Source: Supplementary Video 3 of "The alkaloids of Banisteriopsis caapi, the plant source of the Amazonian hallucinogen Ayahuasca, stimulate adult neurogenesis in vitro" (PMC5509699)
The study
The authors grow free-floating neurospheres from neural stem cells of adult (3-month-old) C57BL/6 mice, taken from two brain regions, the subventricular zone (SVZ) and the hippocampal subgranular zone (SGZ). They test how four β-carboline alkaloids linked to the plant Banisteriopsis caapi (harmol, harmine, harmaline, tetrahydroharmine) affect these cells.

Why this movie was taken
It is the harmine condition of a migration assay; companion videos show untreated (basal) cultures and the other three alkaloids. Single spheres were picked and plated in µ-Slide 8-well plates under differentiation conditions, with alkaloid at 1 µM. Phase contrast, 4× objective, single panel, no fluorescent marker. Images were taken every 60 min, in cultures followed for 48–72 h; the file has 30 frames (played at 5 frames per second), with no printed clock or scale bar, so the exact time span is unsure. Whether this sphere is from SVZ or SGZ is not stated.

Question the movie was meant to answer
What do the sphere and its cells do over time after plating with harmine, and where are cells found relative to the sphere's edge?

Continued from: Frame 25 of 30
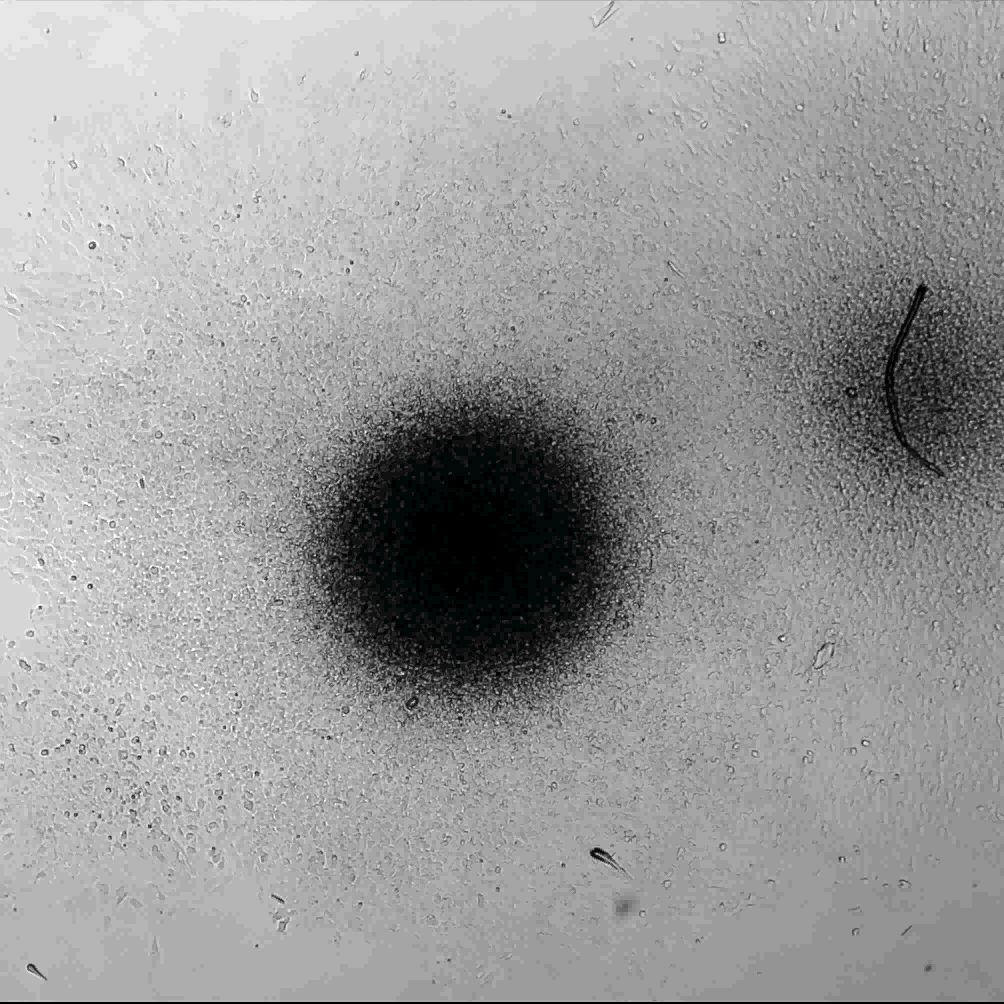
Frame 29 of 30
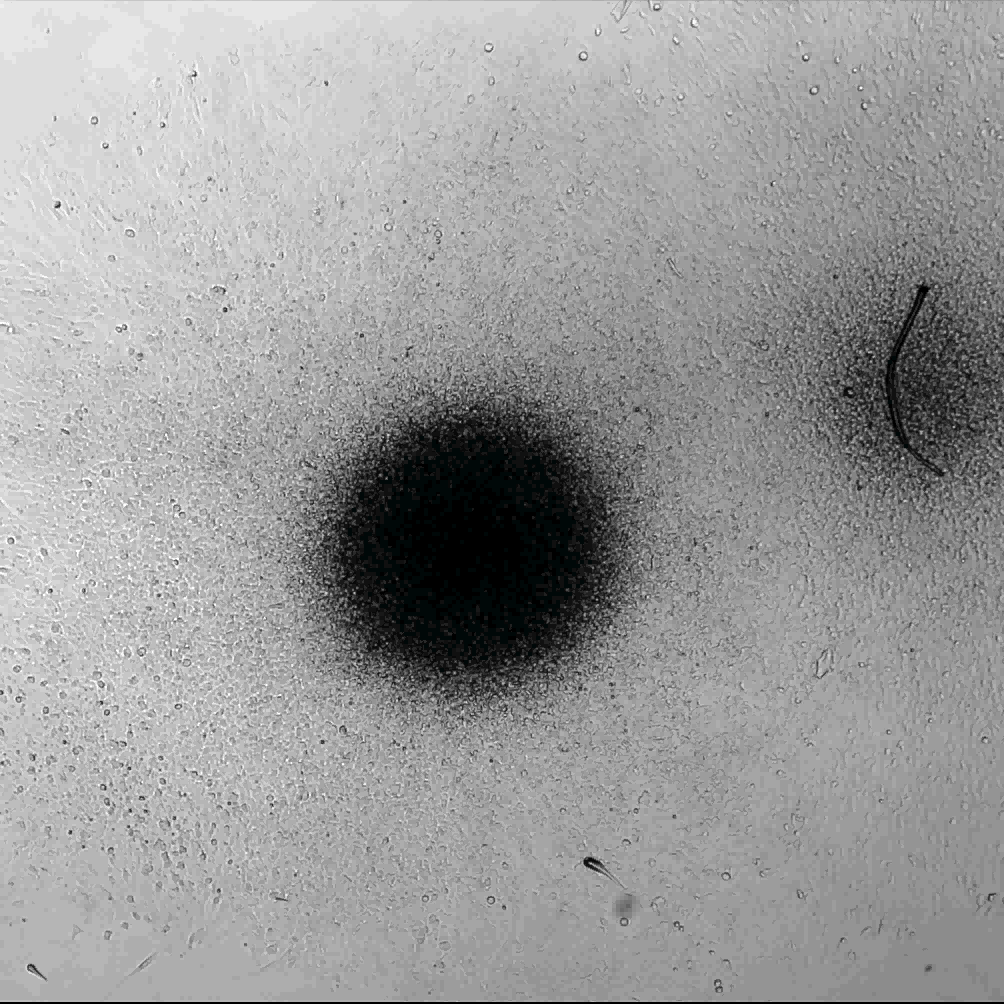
The outgrowth keeps covering open substrate, and cells now meet the view's border on two sides: away from the other large sphere, where the last bare pocket has filled, and directly below the mound, where the sparse front has reached the edge. Further advance there can no longer be measured. The upper front is still open and moves out by about an eighth of the mound's width, a little slower than before at most. Toward the upper corner, elongated cells point outward in loose streams, as expected of polarised migrating progenitors or glia, though their identity and any fine links between them remain unresolved. Below the former island, the lone spindle cell changes shape but hardly travels over several hours, so standing ahead of the sheet does not by itself mean rapid crawling.

More small round bodies now dot the sheet and upper front, and those around the former island are more dispersed. They could be cells rounding up to divide, dying cells or loose debris; hourly images do not separate these.

The central mound narrows by only a percent or two and its core stays opaque, so spreading and rearrangement of cells already in the sheet could account for much of this advance. Any effect of harmine on its extent still requires the untreated comparison.

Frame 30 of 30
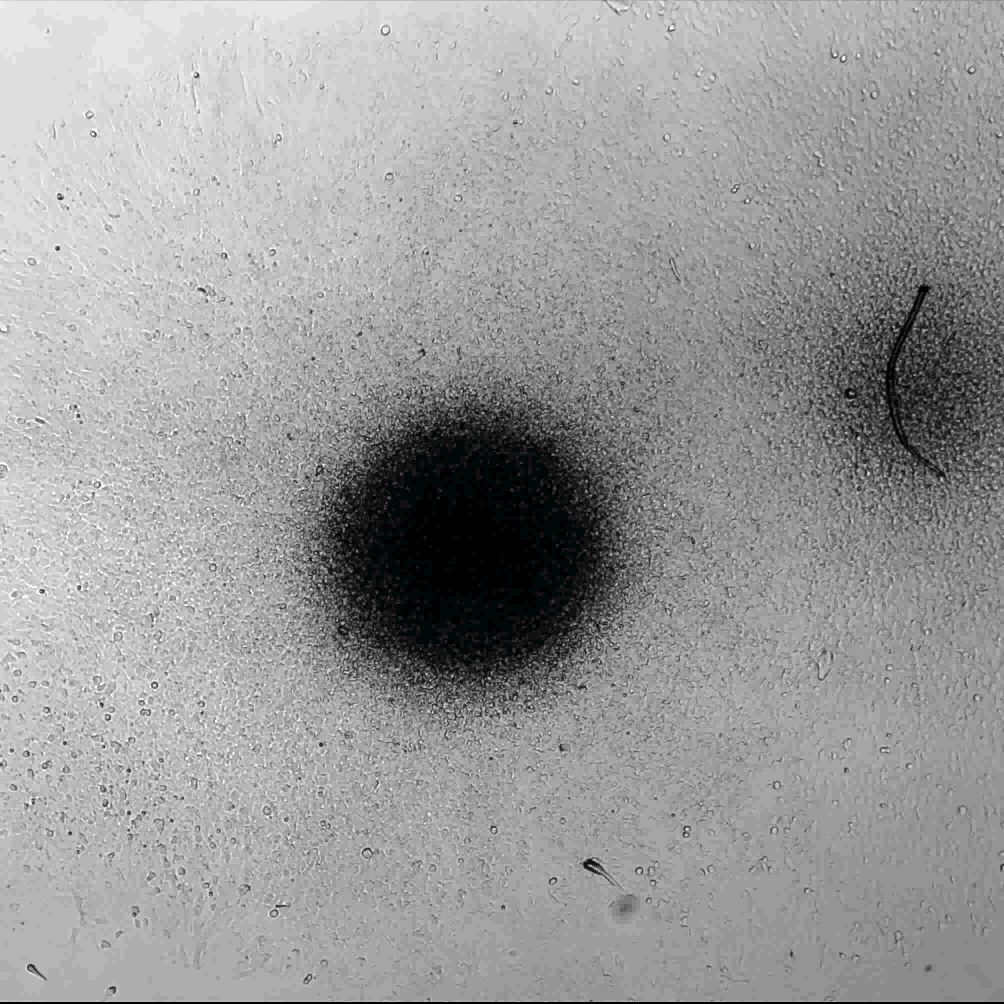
The outgrowth is still advancing in this last interval, nominally one hour. At the upper border, the one long front still open, loose cells move outward by about a twenty-fifth of the mound's width, much the same hourly step as before, so migration has not stopped. The mound's outline barely changes and its core stays opaque.

Many small round bodies now occupy different places. Such turnover suggests loosely held or floating cells and debris, although cells briefly rounding up to divide could also appear and vanish within an hour. Below the former island the lone spindle cell is gone and a compact rounded body lies close by; it may have rounded up, but an hour's gap leaves their identity as one cell unproven.

The movie ends with a steep density gradient: a thick central reserve, a granular slope, then a broad thin layer with elongated, outward-pointing cells at its looser margins. Outgrowth therefore continued in 1 µM harmine, first as a cohesive sheet and later probably with some individual crawling. Neighbouring spheres contributed cells, so not all the covered area belongs to this sphere, and only comparison with untreated cultures can show whether harmine changed its rate.

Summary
A neurosphere holds progenitors and their progeny together by cell–cell adhesion. On an adhesive surface, integrin traction competes with that cohesion and cells spread outward. Times here assume one frame per hour.

At 0 h (frame 1) the central sphere is compact with a smooth edge, while smaller neighbours are already attaching. By 1–3 h (frames 2–4) it attaches, and its outer cells form a continuous skirt, too quickly for division to explain. From about 8 to 16 h (frames 9–17) the sheet thins and fuses with sheets from the neighbouring cluster, island and large sphere. From about 16–20 h (frames 17–21) its front loosens into slender, outward-pointing cells, some apparently separate. The free lower front keeps a nearly constant pace throughout, about a twentieth of the starting sphere's diameter per hour.

By 24 h (frame 25) cells lie about one and a quarter starting diameters beyond the starting lower edge. By 29 h (frame 30) cells cover most of the view and the upper front is still moving, yet a thick, opaque mound remains. Descent from the outer layers, cell spreading and perhaps division probably all feed the sheet.

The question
With harmine, the sphere attaches, flattens and sends cells outward on all sides. Cells are at first continuous with its edge (frames 4–17), then also form a looser, radially oriented fringe beyond the dense layer (frames 21–30). By the end, density falls from the mound through a granular slope to a broad thin layer. The lower margin shows this best, until it reaches the view's border at about frame 28; elsewhere neighbours contribute cells, and after fusion origin cannot be assigned.

In the companion untreated movie, the sphere also spreads as a sheet with slender cells at its edge, but it starts later and its front moves at about three quarters of this speed (frames 9–25). Harmol and harmaline spheres reach about as far as this one. That fits faster outgrowth with the alkaloids but does not prove it: each is one sphere, the untreated one began smaller, and time since plating is unknown. Without markers, cell identity stays unresolved.

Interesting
First, the central mound steepens after its early slump. Its granular shoulder narrows by about a tenth from frame 11 to 30, while its near-black centre widens by almost a tenth after frame 6, mainly on the lower side. Meanwhile the other large sphere flattens and lightens. Inner cells may be compacting through cadherin adhesion and actomyosin tension. The harmaline mound also narrows around a black core, whereas the untreated mound keeps widening and lightens, so starting thickness could matter as much as drug. Confidence is low to moderate, because opacity is not thickness. Confocal height maps with and without blebbistatin, on size-matched spheres, would test it.

Second, the front changes from cohesive sheet to looser, elongated cells after about 16–20 h. This could reflect weaker junctions, differentiation or falling density. Slender edge cells also appear in the untreated movie, so this is not special to harmine. Confidence is moderate for the change and low for its cause. Sparse labelling with N-cadherin, GFAP and doublecortin staining would help.

Third, round bodies cluster around the former lower island (frames 9–30), and many shift between the last frames. They could be dying, dividing or loosely attached cells. In human neural progenitors, harmine raised proliferation without detectable death (PMC5144684), in growth medium and most strongly at a higher dose. Confidence is high for the clustering and low for identity. Faster imaging with caspase and phospho-histone H3 labels, alongside untreated cultures, would distinguish these.

